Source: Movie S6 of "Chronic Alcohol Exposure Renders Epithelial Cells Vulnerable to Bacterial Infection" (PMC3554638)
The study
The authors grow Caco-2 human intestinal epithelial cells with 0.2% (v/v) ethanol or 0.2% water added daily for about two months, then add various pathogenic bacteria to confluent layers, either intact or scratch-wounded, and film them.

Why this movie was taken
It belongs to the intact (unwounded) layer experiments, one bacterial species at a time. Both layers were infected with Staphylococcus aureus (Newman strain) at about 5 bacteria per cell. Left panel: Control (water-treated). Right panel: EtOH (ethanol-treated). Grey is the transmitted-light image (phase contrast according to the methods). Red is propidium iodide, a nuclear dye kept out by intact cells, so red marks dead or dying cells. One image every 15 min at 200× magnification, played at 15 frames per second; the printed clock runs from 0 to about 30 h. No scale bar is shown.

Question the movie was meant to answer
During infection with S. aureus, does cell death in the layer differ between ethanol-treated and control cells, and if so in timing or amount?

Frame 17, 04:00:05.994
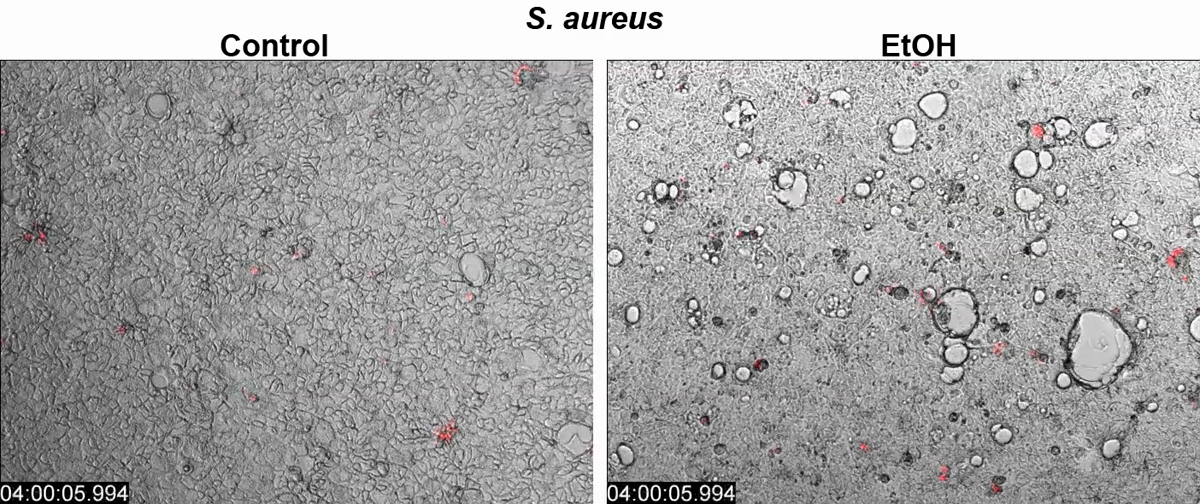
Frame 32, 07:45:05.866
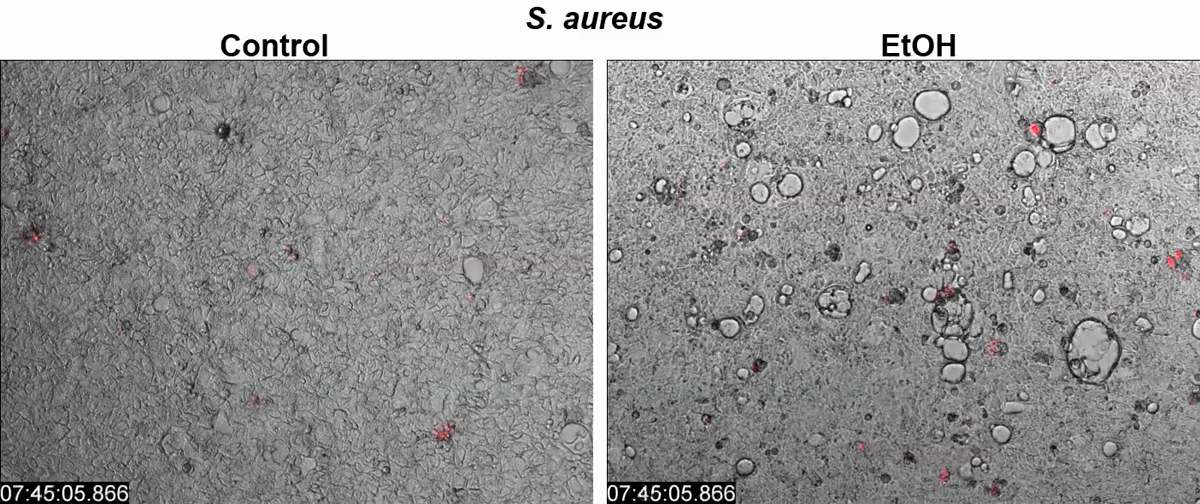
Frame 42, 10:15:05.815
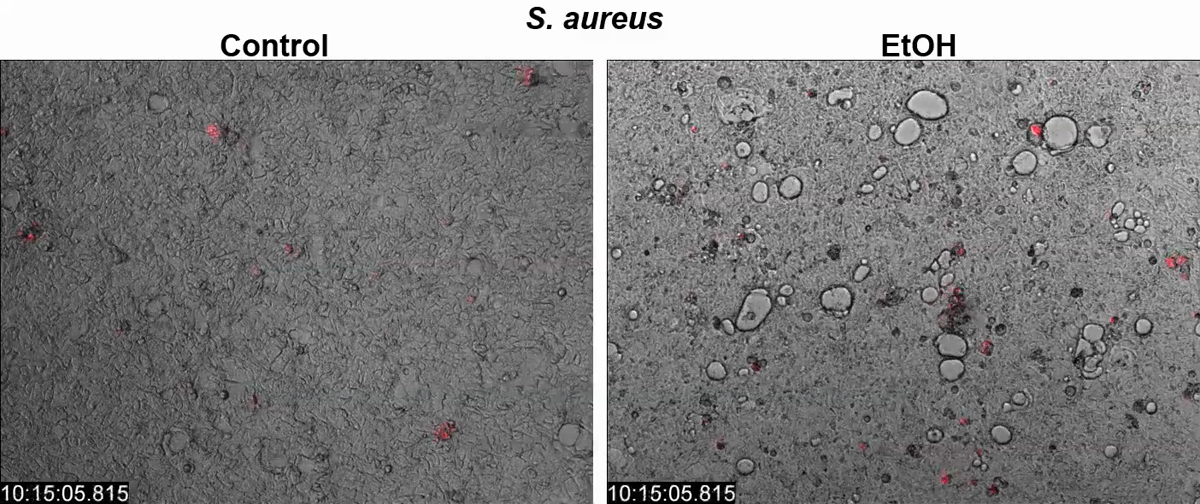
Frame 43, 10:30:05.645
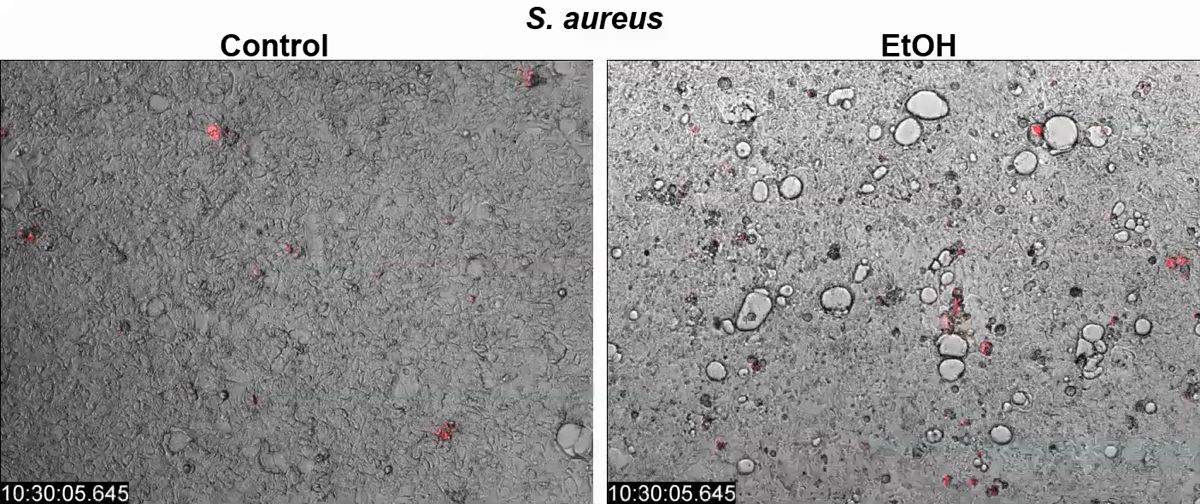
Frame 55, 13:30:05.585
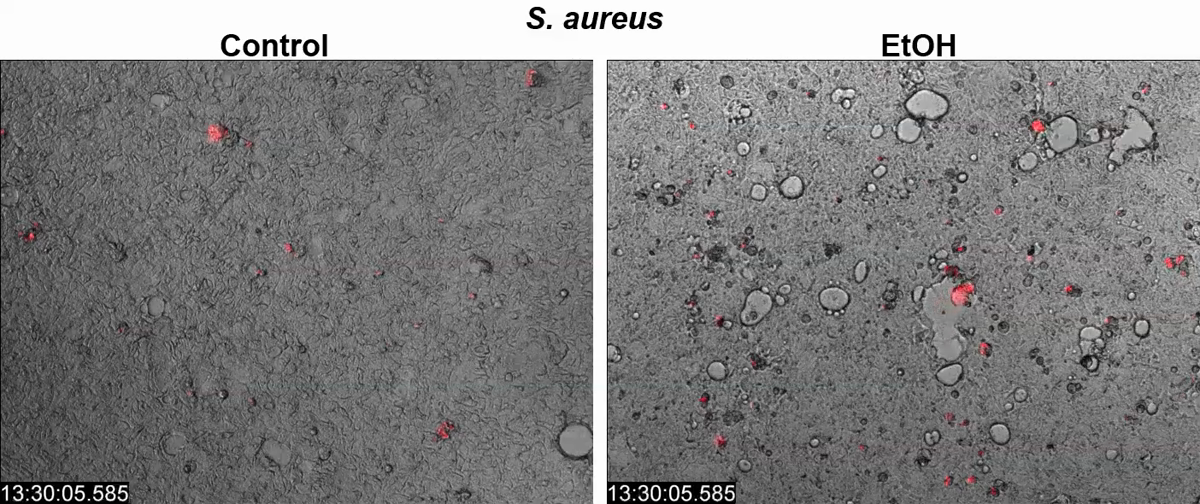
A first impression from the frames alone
One of the first late deaths in the control layer falls at a former fluid space, after a bright patch returns there. Seen: the control sheet's interior clear space (about 2 h 45 min to 9 h) fades into continuous epithelium. At about the same place a small bright patch appears by about 22 h 15 min without propidium, and cells beside it stain at about 25 h 30 min to 26 h 30 min, among the earliest of the control rise. This space is much rarer in control than in EtOH, so the coincidence is more telling. Inference: the site kept a local weakness for over 12 h, and an optical change (lifting, rounding or refilling) gave about 3 h of warning before membrane failure. It is one site, and other control deaths arise elsewhere.

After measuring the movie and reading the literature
Collapsed fluid blister, then late death there
At one spot in the control gut-cell layer infected with S. aureus, a fluid blister collapsed, left a dark rounded body and a bright patch, and took up the death dye about 16 hours later, among the first of the late deaths; most other blisters checked did not clearly repeat this.

What could not be tested comes first: there are no z-sections, cell labels or replicate fields, and the attempt to turn this site into a rule gave mixed results.

At one site in one control field, the first reader's coincidence is real. Drift is under 1.5 px. A clear space opens at about 2 h 15 min and collapses at 8-9 h. The later bright patch lies inside its footprint and the first propidium on its edge, about the fourth of 88 late control deaths.

The interval differs from the account given. A pale disc lingers to about 12 h, a dark granular clump condenses at the rim from about 11 h and stays for about 10 h, and the bright patch builds from about 15 h, giving 9 h rather than 3 h before dye. Dye enters within about 4 px of the clump at 24 h 45 min to 25 h. Against this reading, texture over the old space does return to that of the layer around it, and the clump fades before dye enters. I infer, for this site, a collapsed dome whose cells were partly retained as a raised clump and died late.

Does it repeat? Of six domes or dome groups I followed by eye in this movie, two show collapse, clump, then dye: this one and a central EtOH group, where a hole then opens. Two control cases are ambiguous, one control dome closes quietly, and the largest EtOH dome leaves an unstained clump. Another control clump stains and shows the same bright patch without a clear earlier dome.

As a rule, early S. aureus control deaths are enriched near former domes (8 of 40, about 1.1 expected), but without the discovery site only 4 of 12 settings stay below p 0.05. The other three panels tested show no enrichment. In the L. monocytogenes control, 4 of 8 first holes overlap former domes (0.7 expected, p 0.002), weakening in later frames and not seen in EtOH; one dome there collapses, leaves dye, and a hole opens. An uninfected dome cluster collapsed without dye. P. aeruginosa was not tested.

The paper reports total propidium only; Fig. 4 and Fig. S2 show this experiment, the patch is visible in S2, and neither is discussed in these terms. The nearest opened paper, PMC9257086, describes infected cells extruded as mounds that die. What is left as new is one dome site with a delayed death.

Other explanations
1. Lasting local weakness of the sheet (first reader). FOR: 8 of the first 40 late control deaths lie in or near former domes, about 1.1 expected; first L. monocytogenes control holes overlap domes in 4 of 8, 0.7 expected, p 0.002. AGAINST: without the discovery site, only 4 of 12 threshold settings give p below 0.05 (range 0.02-0.86; 8 of 12 with it); no enrichment of deaths in S. aureus EtOH (3 of first 40), L. monocytogenes control (2 of 40) or L. monocytogenes EtOH (0 of 40). UNTESTED: any measure of weakness. Probability 0.2.
2. Coincidence of a death with an old dome. FOR: 88 late deaths and 12 detected domes, and most followed domes did not repeat the sequence. AGAINST: a visible clump and patch between collapse and dye at the same pixels. Probability 0.18.
3. Debris settled at the site. AGAINST: the clump forms in place from the shrinking rim and hardly moves for about 10 h. Its fading before dye is not explained by my reading. Probability 0.05.
4. Compression, focus or brightness artefact. The panel darkens and softens with time, so absolute contrast is soft; the change is local. Probability 0.02.

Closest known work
Nearest opened: PMC9257086 (passages): Listeria-infected MDCK cells are squeezed out as mounds by about 24 h and ultimately die. Same: a raised cell group before death in an infected sheet. Differs: no dome, other bacterium and cell line, mounds driven by neighbours. PMC10690596 (opened, word search only): domes with a fluid lumen and stiffer cells by AFM; no match for collapse, deflation, rupture, death or extrusion. PMC2796999 (passages): apoptotic mammary cells extruded with barrier kept; no infection, no dome. PMC13263299 (not opened): dome formation as a Caco-2 differentiation readout. Left as new: only that a dome's collapse site held a clump which took dye about 16 h later, at one site. No report of this link was found, in few searches of titles and abstracts.

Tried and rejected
Drift or repeated frames (rejected). General rule that late deaths fall at former domes: S. aureus control 8 of first 40 and 9 of 88 (about 1.1 and 2.4 expected); against it, S. aureus EtOH 5.3% of 544 (6.7% expected), L. monocytogenes control 3.3% of 699 (5.0%), L. monocytogenes EtOH 1.5% of 657 (2.3%); unstable without the discovery site. Hole test: L. monocytogenes control 4 of 8 (p 0.002), 4 of 9 (p 0.02), 5 of 20 (p 0.036) at frames 34, 35, 36; L. monocytogenes EtOH 0 of 1, 1 of 2, 1 of 4 (not significant); S. aureus EtOH 1 of 2 at frame 84 and 0 of 6 at frame 103; S. aureus control 0 of 1. One nominal dome is a faint smooth patch without a rim and could be an incipient hole. No correction for several tests was made.

